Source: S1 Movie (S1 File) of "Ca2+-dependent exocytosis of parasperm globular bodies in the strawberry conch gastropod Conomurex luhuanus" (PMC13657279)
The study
This snail makes fertilizing eusperm and non-fertilizing parasperm. Parasperm carry numerous large globular bodies and have undulating membranes, built of many axonemes, along both sides. The authors dilute sperm from the male duct into artificial seawater, film the parasperm, and test how ions and calcium channel blockers affect the globular bodies and the movement of the undulating membranes.

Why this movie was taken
It is part of the basic description of globular bodies after dilution. It shows part of one parasperm 30 min after dilution in artificial seawater. Phase contrast, no fluorescent marker; intact globular bodies look bright and round. A yellow arrowhead marks one globular body chosen by the authors. Single panel, opening with a title card. Recorded at 500 fps (2 ms per frame), played at 0.06× speed; a clock in ms is printed at top right, reading 574 ms at the end. Scale bar 10 µm.

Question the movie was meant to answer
What, if anything, happens to the marked globular body over this fraction of a second, and how fast?

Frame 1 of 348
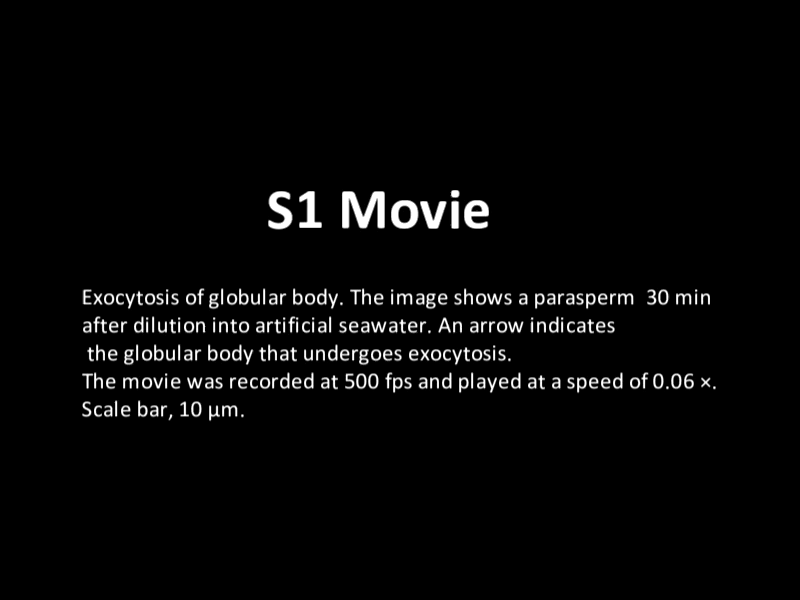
The strawberry conch makes two kinds of sperm: eusperm, which fertilize eggs, and parasperm, which do not. The parasperm is a large cell packed with membrane-bound globular bodies and rowed along by an undulating membrane on each side, each driven by many axonemes. In other snails, such cells are thought to carry, nourish or protect eusperm, or to alter the female tract; what the globular contents do here is not something this movie can settle.

In regulated exocytosis generally, a vesicle docks beneath the plasma membrane, a trigger (often a rise in calcium) drives membrane fusion, and the contents disperse through the opening. Dilution from the male duct into seawater changes the cell's ionic surroundings, which is why the study tests ions and calcium channel blockers. An intact body should look bright and round in phase contrast because its dense contents refract light; losing them should abolish that contrast. Sudden loss could also mean lysis or swelling and rupture, so the site and speed of the change matter.

No cell is visible yet. The title card gives only the authors' interpretation, that the marked body undergoes exocytosis 30 min after dilution, so its starting state remains to be seen.

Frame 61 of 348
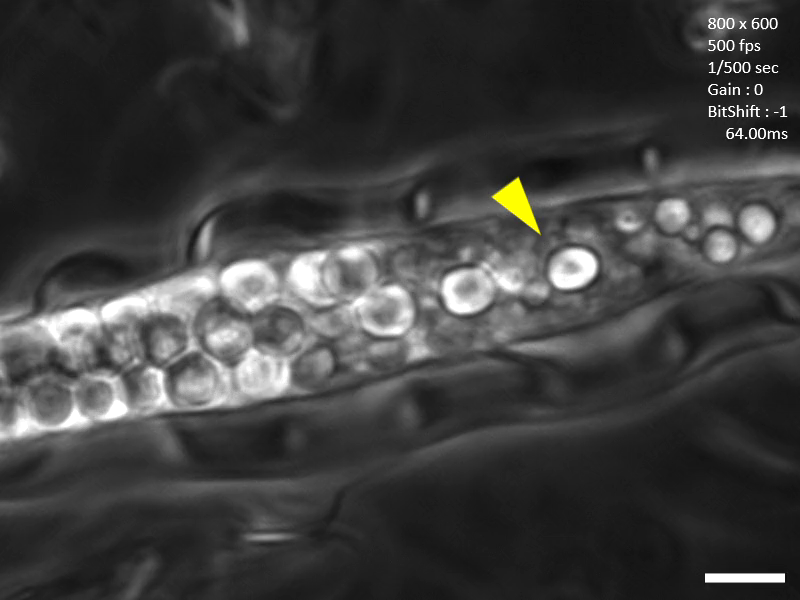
At 64 ms the parasperm still holds its marked globular body intact: it is bright, smooth-edged and nearly round, about 6 µm across, so its dense contents are still enclosed. That is very large for a secretory vesicle, since most in other cells are well under a micrometre. If it discharges, membrane fusion would have to release a large volume at once.

The rest of the cell gives context. At one end the bodies are packed so tightly that they press each other into polygons, while around the marked body they are sparse and separated by grainy cytoplasm. After 30 min in seawater this stretch may already have lost bodies, but uneven loading from the start would look the same. The greyer bodies in the packed region could be altered or simply at another focal depth.

The undulating membranes along both flanks are thrown into a series of bends, as expected of coordinated axonemes, but one view cannot show whether they are beating.

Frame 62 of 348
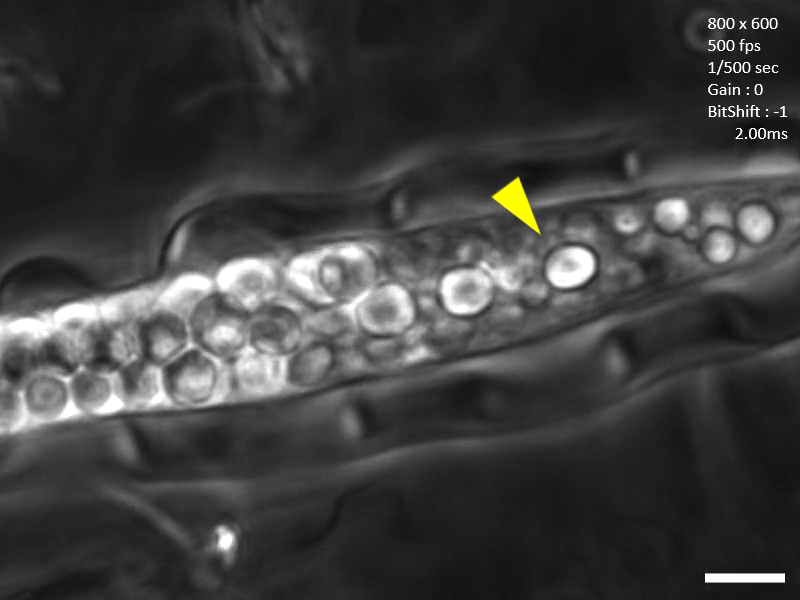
The clock now reads 2 ms, so this view comes before the 64 ms one shown earlier, and the two must be read in reverse order. Across those 62 ms the marked globular body keeps its contents: it is equally bright, round and sharply edged at both times, and holds its place among its neighbours. No fusion or rupture has occurred by 64 ms, and the packed bodies also keep their arrangement, which argues against general lysis.

The undulating membranes are active. Their bends sit at different places along both flanks at the two times, while the cell body shifts by less than about a micrometre. Dynein-driven sliding within the many axonemes, coordinated along each membrane, probably produces these bends. Two views cannot give the wave's direction or speed, since a bend could have been replaced by the next one. Axonemal motility therefore continues 30 min after dilution, so the marked body sits in a cell that still has ATP.

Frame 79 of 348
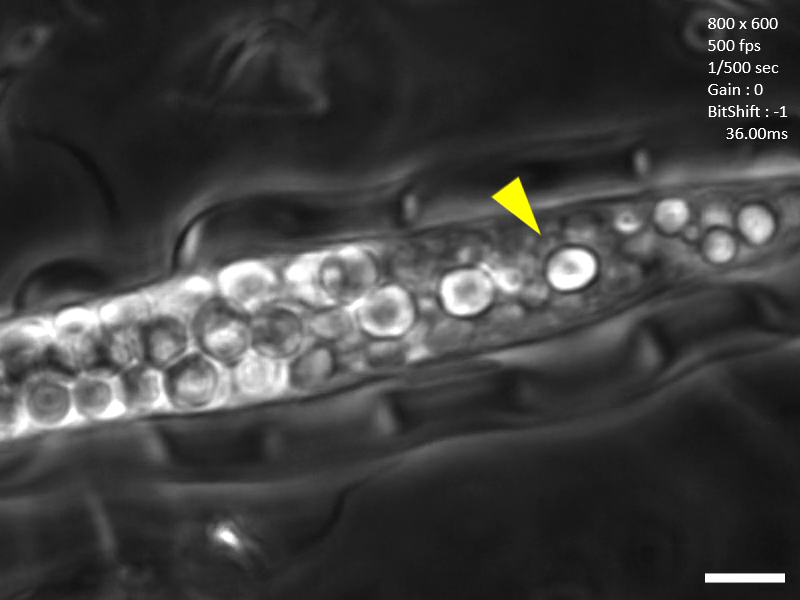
Both undulating membranes are propagating bends along the parasperm, from the densely packed end toward the sparse end where the marked body sits. This settles the direction left open earlier, because individual bends can now be followed continuously. Over 34 ms, those on the flank farther from the arrowhead advance about 3 to 4 µm (roughly 95 to 120 µm/s). On the near flank, the dome beside the packed bodies moves at about 100 µm/s, but bends farther along advance only 1 to 1.7 µm (about 35 to 50 µm/s). Speed therefore varies along one membrane as well as between the two, which suggests that each row of axonemes coordinates its own dynein-driven wave.

In this species the packed, rounded end is anterior, and cells trapped on glass mostly send waves from anterior to posterior (PMC9271582). The packed end is therefore probably toward the front, and contact with the glass could explain why the body barely moves.

The marked globular body remains bright, round and sharply bounded at 36 ms. Its contents are retained while the membranes beat, so beating alone does not promptly discharge it.

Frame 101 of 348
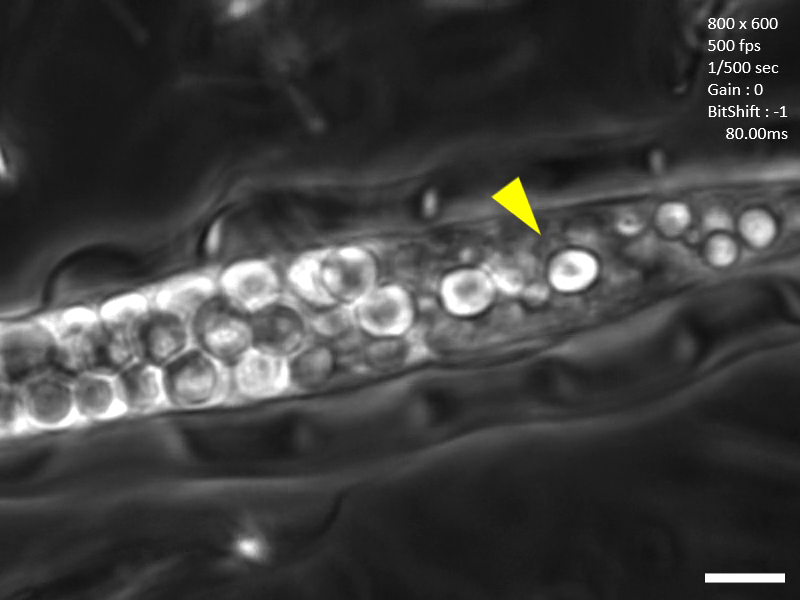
The marked globular body has still not discharged at 80 ms. It keeps its brightness, round outline and sharp edge, so its contents remain enclosed, and the packed bodies beside it keep their shapes and contacts. Whatever would trigger release, this body has not responded visibly yet.

Both undulating membranes keep sending bends toward the sparse end. On the far flank they advance about 2.5 to 4.7 µm in 44 ms (roughly 60 to 105 µm/s), a little slower than before and slowest nearest the packed end. On the near flank they advance about 2 to 4 µm (roughly 45 to 90 µm/s), mostly faster than I measured earlier, with the greater advance nearer the packed end. Wave speed therefore varies with time and with position along each membrane, and the two sides still run separately.

Beside the cell, a small refractile object flashes about 40 times a second. This may be a beating eusperm, though it is too poorly resolved to identify.

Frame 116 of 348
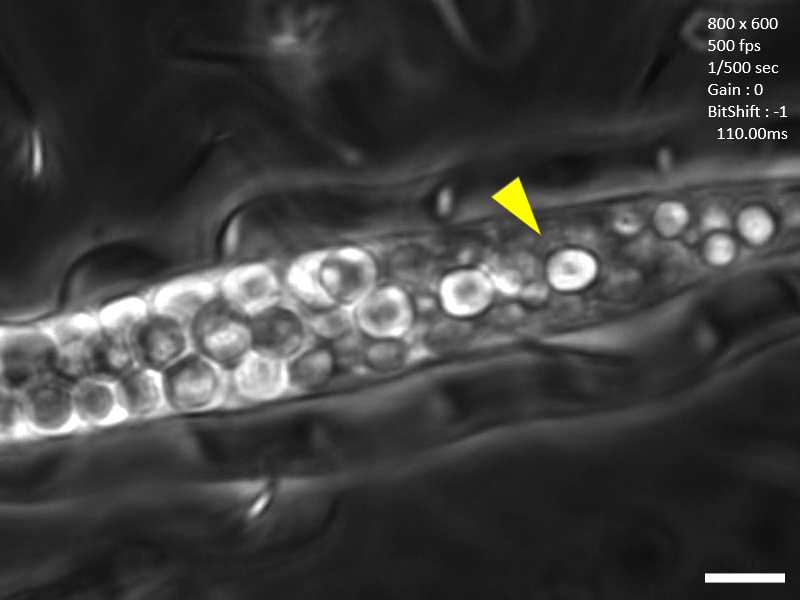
The marked globular body still holds its contents at 110 ms. Its bright interior, rounded outline and sharp edge persist, and its neighbours stay unchanged, so neither fusion nor rupture has begun visibly.

Both undulating membranes keep sending bends toward the sparse end, but the far one has slowed further. Its bends advance about 1.3 to 2.6 µm in 30 ms (roughly 45 to 85 µm/s), while those on the near flank advance about 1 to 2.4 µm (35 to 80 µm/s). The speed gap has therefore closed. Equivalent bends lie farther apart on the far membrane (about 32 to 35 µm against 20 to 28 µm), so at similar speeds it does not beat more often than the near one. Different wavelengths still make separate control of each row plausible.

The flashing object now resolves as a rod rocking through a cycle of about 24 ms, which strengthens the eusperm reading. A thin filament also bends and straightens within milliseconds at the far margin below the marked body; it is probably a eusperm flagellum, though a loosened parasperm axoneme is possible.

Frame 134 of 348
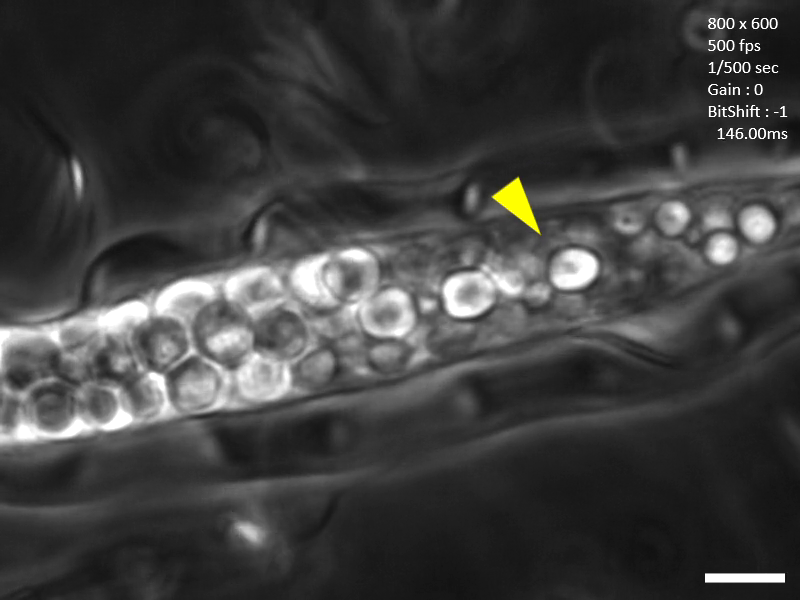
The marked globular body remains sealed at 146 ms. It keeps its bright contents and sharp edge, and it shifts only about 0.3 µm together with its neighbours, so the whole cell has moved slightly and nothing has swelled or opened. The packed bodies also keep their shapes and contacts.

The two undulating membranes now carry bends at similar speeds toward the sparse end: about 2 to 3.4 µm in 36 ms on the far flank (roughly 60 to 95 µm/s) and 1.8 to 3.5 µm on the near flank (roughly 50 to 100 µm/s). Bends on the far flank remain more widely spaced, so at similar speed that membrane beats no more often than the near one; the different wavelengths still fit separately organised axoneme rows.

The flexing filament below the marked body keeps travelling along the cell toward the sparse end. Since about 15 ms it has moved at roughly 180 µm/s on average, about twice as fast as the nearby bends. That favours a free eusperm swimming along the parasperm over a loosened axoneme, although a wave passing along a fixed filament could look similar.

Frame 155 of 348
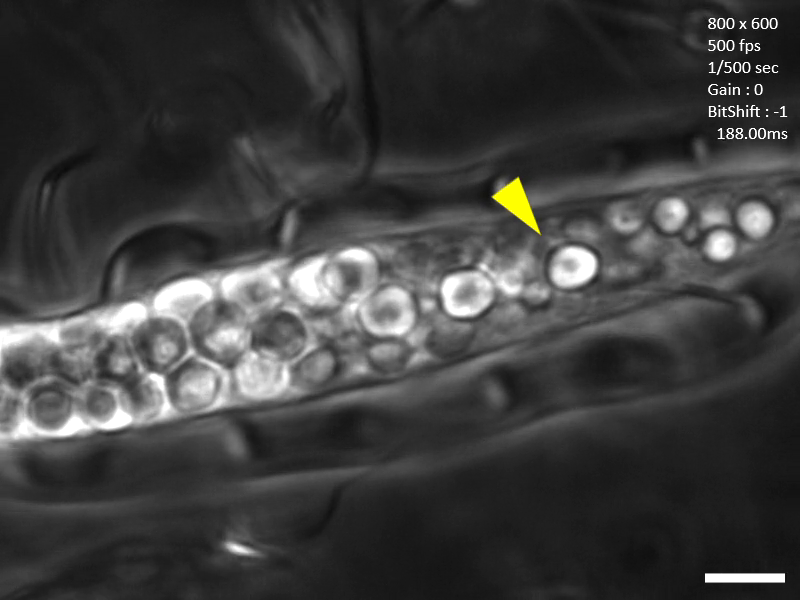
The marked globular body is still sealed at 188 ms. It stays bright, round and sharply edged, and drifts only about 0.3 µm with its neighbours, while the packed bodies keep their polygonal contacts. No swelling or dimming precedes release so far, so any discharge has yet to begin visibly.

The two undulating membranes now carry bends toward the sparse end at matching speeds, about 2.6 to 4 µm in 42 ms (roughly 60 to 95 µm/s). Equivalent bends are about 33 µm apart on the far flank and 20 to 28 µm on the near flank, so at these speeds both membranes beat at roughly 2 to 4 Hz. Similar speed with different spacing suggests that each axoneme row sets its own wavelength.

Beyond the near flank, a long filament folds into a hairpin by 168 ms and is straight by 188 ms, probably a eusperm flagellum. The rocking rod keeps its cycle of about 24 ms, more than ten times faster than the membranes.

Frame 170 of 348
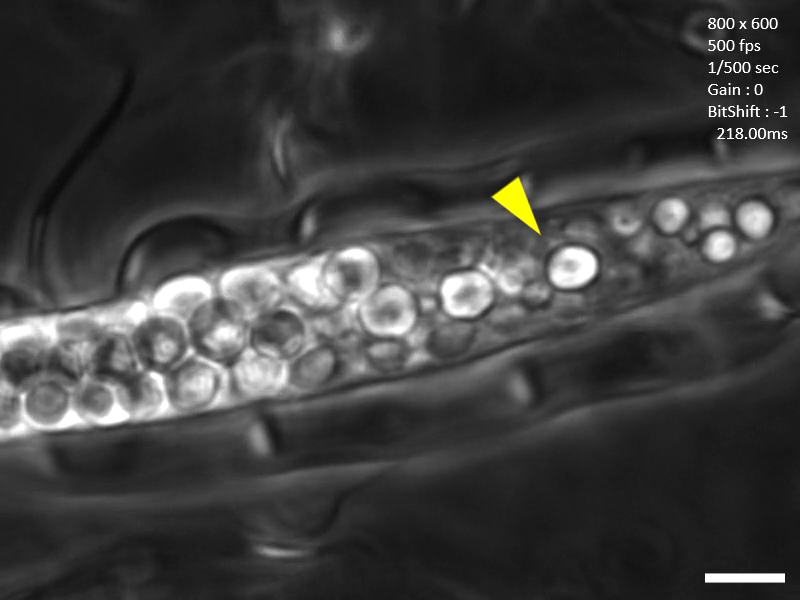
The parasperm drives its far membrane at a quicker pace while the marked globular body stays sealed at 218 ms. Its bright contents, outline and sharp edge are unchanged, and the packed bodies keep their contacts, so neither fusion nor lysis has visibly begun.

Both undulating membranes carry bends steadily toward the sparse end: about 3.3 to 3.6 µm in 30 ms on the far flank (roughly 110 to 120 µm/s) and 2 to 2.5 µm on the near flank (roughly 70 to 85 µm/s). Equivalent bends lie about 33 µm apart on the far flank and 22 to 28 µm apart on the near one. At these speeds both membranes beat at roughly 3 Hz, the far one moving a longer wave faster. A longer, faster wave on one side fits separately coordinated axoneme rows.

Beyond the near flank, filaments change curvature within a few milliseconds, as expected of eusperm flagella, and far faster than these membrane waves.

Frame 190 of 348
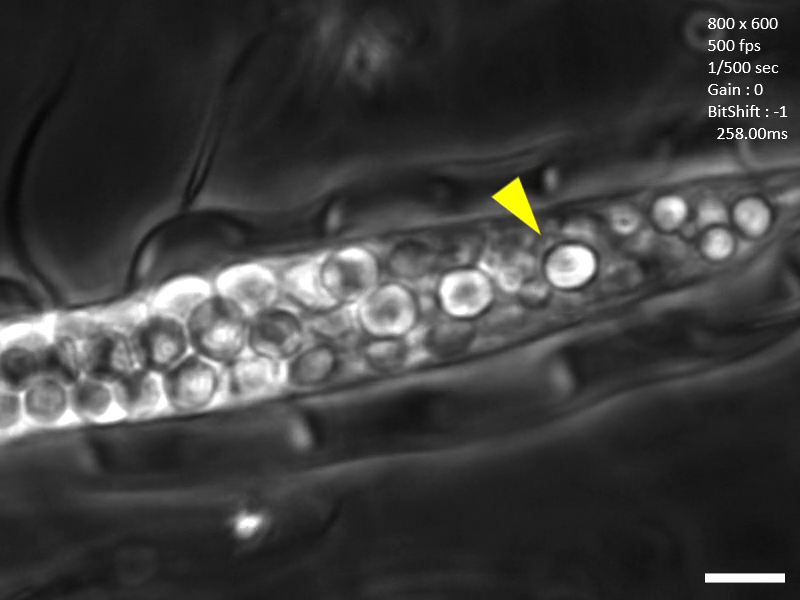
The parasperm's two membranes have drifted apart in speed again, while the marked globular body still holds its contents at 258 ms. Its brightness, sharp edge and size are unchanged, and the packed bodies keep their contacts, so there is still no swelling, dimming or opening that would mark fusion or rupture.

Far-flank bends advance about 5 µm in 40 ms toward the sparse end (roughly 125 µm/s), while near-flank bends advance about 1.5 to 3 µm (40 to 80 µm/s), slowest next to the packed bodies. With far-flank bends still 33 µm apart, that membrane now beats near 4 Hz and the near one at about 2 to 3 Hz. The pace on each side therefore wanders, which fits axoneme rows that are only loosely coupled.

The globular bodies shift together by about 0.2 to 0.4 µm toward the packed end. That is opposite to the waves, as expected if they push fluid backward, though passive drift could do the same.

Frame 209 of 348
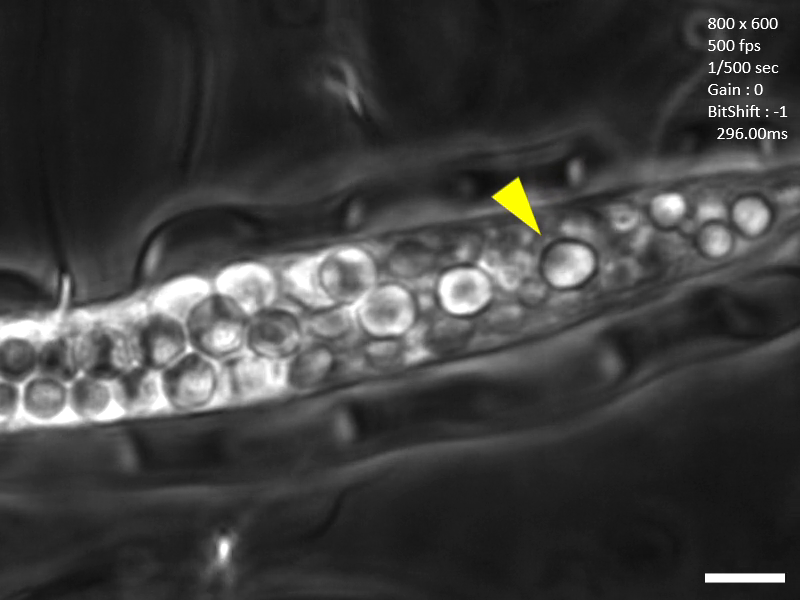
The marked globular body has begun to lose its contrast, the first sign that its contents are being diluted or released. Loss starts on the side facing the packed end and the near flank: shading there spreads outward from about 268 ms, reaches the rim by 278 ms, and halves that sector's brightness by about 294 ms. The opposite side visibly dims only from about 286 ms, although its brightness is clipped and could hide a small earlier fall. The nearby bright bodies keep their brightness and the packed ones their contacts, which argues against a focus shift or general lysis.

The outline persists and is slightly rounder. One-sided onset fits a fusion pore letting water into the dense contents, as in mucin granules of other cells, which hydrate and swell after fusion. A local tear remains possible, since no opening or escaping material is visible. A thin filament also sweeps against the near flank about 10 µm away, so a mechanical trigger cannot be excluded, though similar contacts elsewhere caused no loss.

Both membranes beat through this onset without pause, far-flank bends advancing about 5.5 to 6.5 µm in 38 ms (roughly 150 to 165 µm/s) and near-flank bends about 0.7 to 2.5 µm (20 to 65 µm/s).

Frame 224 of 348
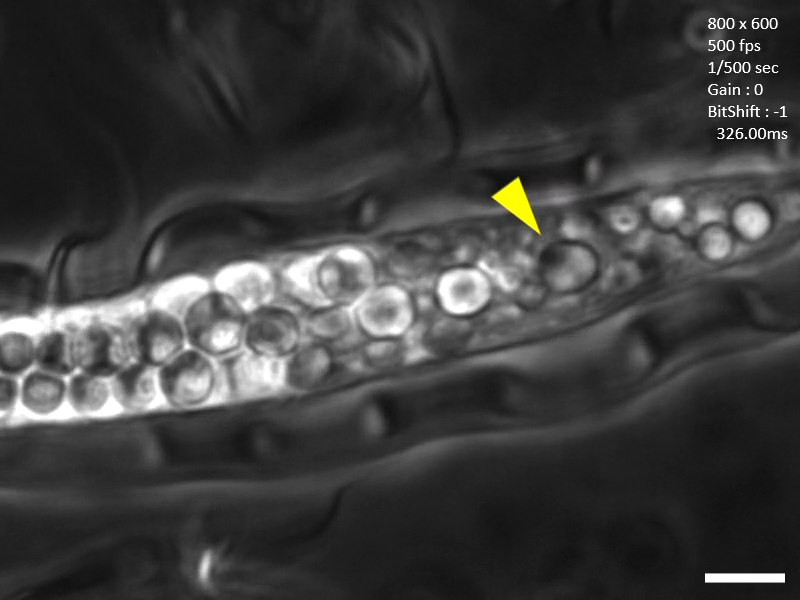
The marked globular body keeps losing its dense contents unevenly, as if water is entering or material leaving mainly at one site. The sector facing the packed end and the near flank, where the loss began, has lost about nine tenths of its contrast by 316 ms, when the opposite side is only about half dimmed. By 326 ms it is a dark patch with no clear rim beside it, while brighter material remains across the body. The outline widens slightly to about 7 µm, most clearly along its short axis, so its contents are probably hydrating and swelling.

This asymmetry fits a local fusion pore better than uniform osmotic swelling, but a local tear would look similar. No opening or plume is visible, and the pore could face toward or away from the viewer. Several packed bodies show similar dark sectors, so they may be partly altered too, although they do not change here.

The neighbouring bright bodies stay intact, so the response remains local. Both membranes keep beating: far-flank bends advance about 4 µm in 30 ms, near-flank bends at most about 2 µm.

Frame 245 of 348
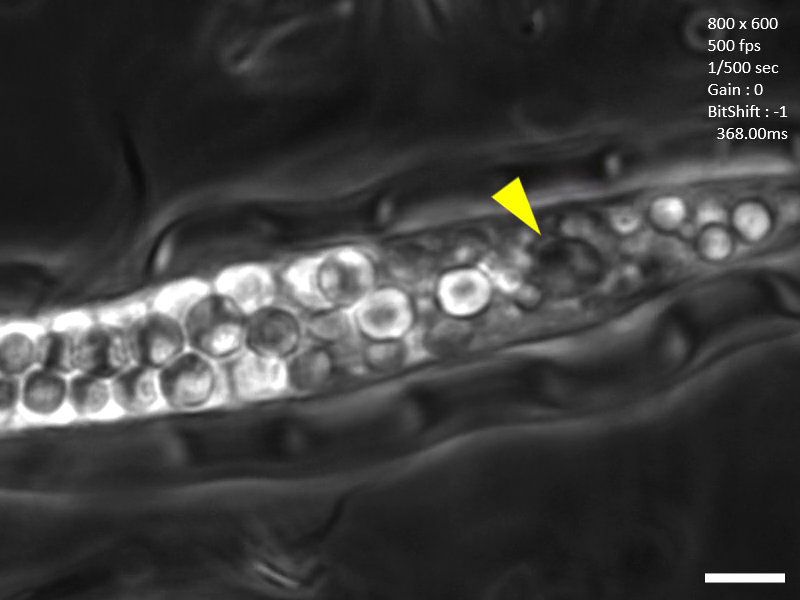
The marked globular body has now lost most of its dense contents, about 100 ms after shading began on one side. The dark sector on the side facing the packed end spreads across the interior between 326 and 360 ms, and by 368 ms only mottled grey remains, about nine tenths of the contrast being gone. Dilution or release has therefore swept from one side to the other, which favours entry or exit at a local opening over uniform hydration.

The body has also widened from about 7 by 6 µm when intact to roughly 8 by 7 µm, and its edge has blurred as its refractive index approaches that of its surroundings. A small body on its near-flank side is pushed outward by about 0.4 µm, so hydrating contents probably swell rather than merely fade. No plume is visible, but dispersed material may lack contrast, so fusion with the plasma membrane and internal rupture remain hard to separate.

Neighbouring bright bodies stay intact. Bends advance about 4.6 µm on the far flank and 1 to 2 µm on the near one, so the membranes keep beating through the discharge.

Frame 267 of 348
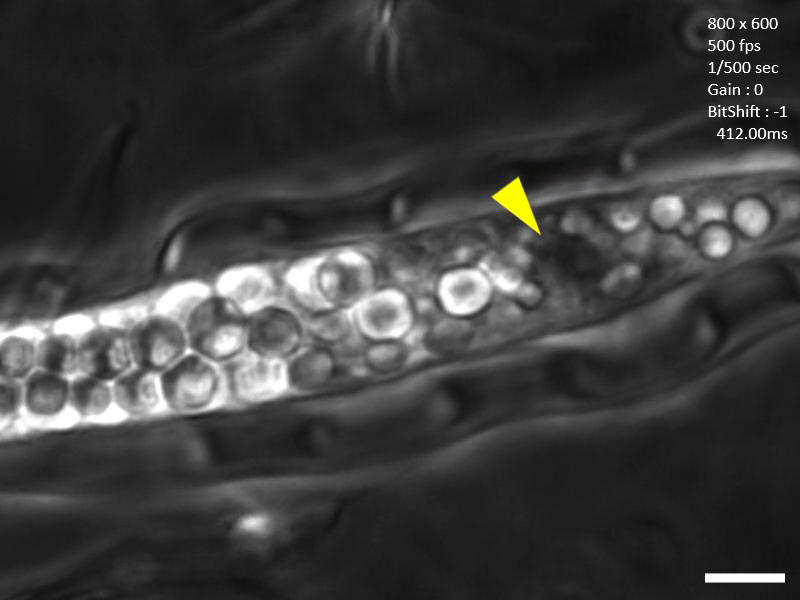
The marked globular body has now lost nearly all the optical contrast that defined it, about 120 to 140 ms after shading began. A faint disc and partial rim are still traceable around 390 ms, but by 404 to 412 ms only a dark, ill-defined patch remains, so this last stage is slower than the onset. The contents have probably diluted until they no longer refract light differently from their surroundings.

The limiting membrane may have flattened into the plasma membrane, or may persist as an invisible, water-filled compartment. Small bodies on its sparse side become clearer, as if the swollen body has receded or become transparent. With no plume or dent in the cell surface visible, internal rupture is not excluded.

Intact neighbours and the partly dark packed bodies do not follow, so the event stays confined to one body. The membranes beat on, with bends advancing about 3.5 to 4 µm in 44 ms on the far flank and 1 to 2 µm on the near one, so axonemal activity survives the discharge.

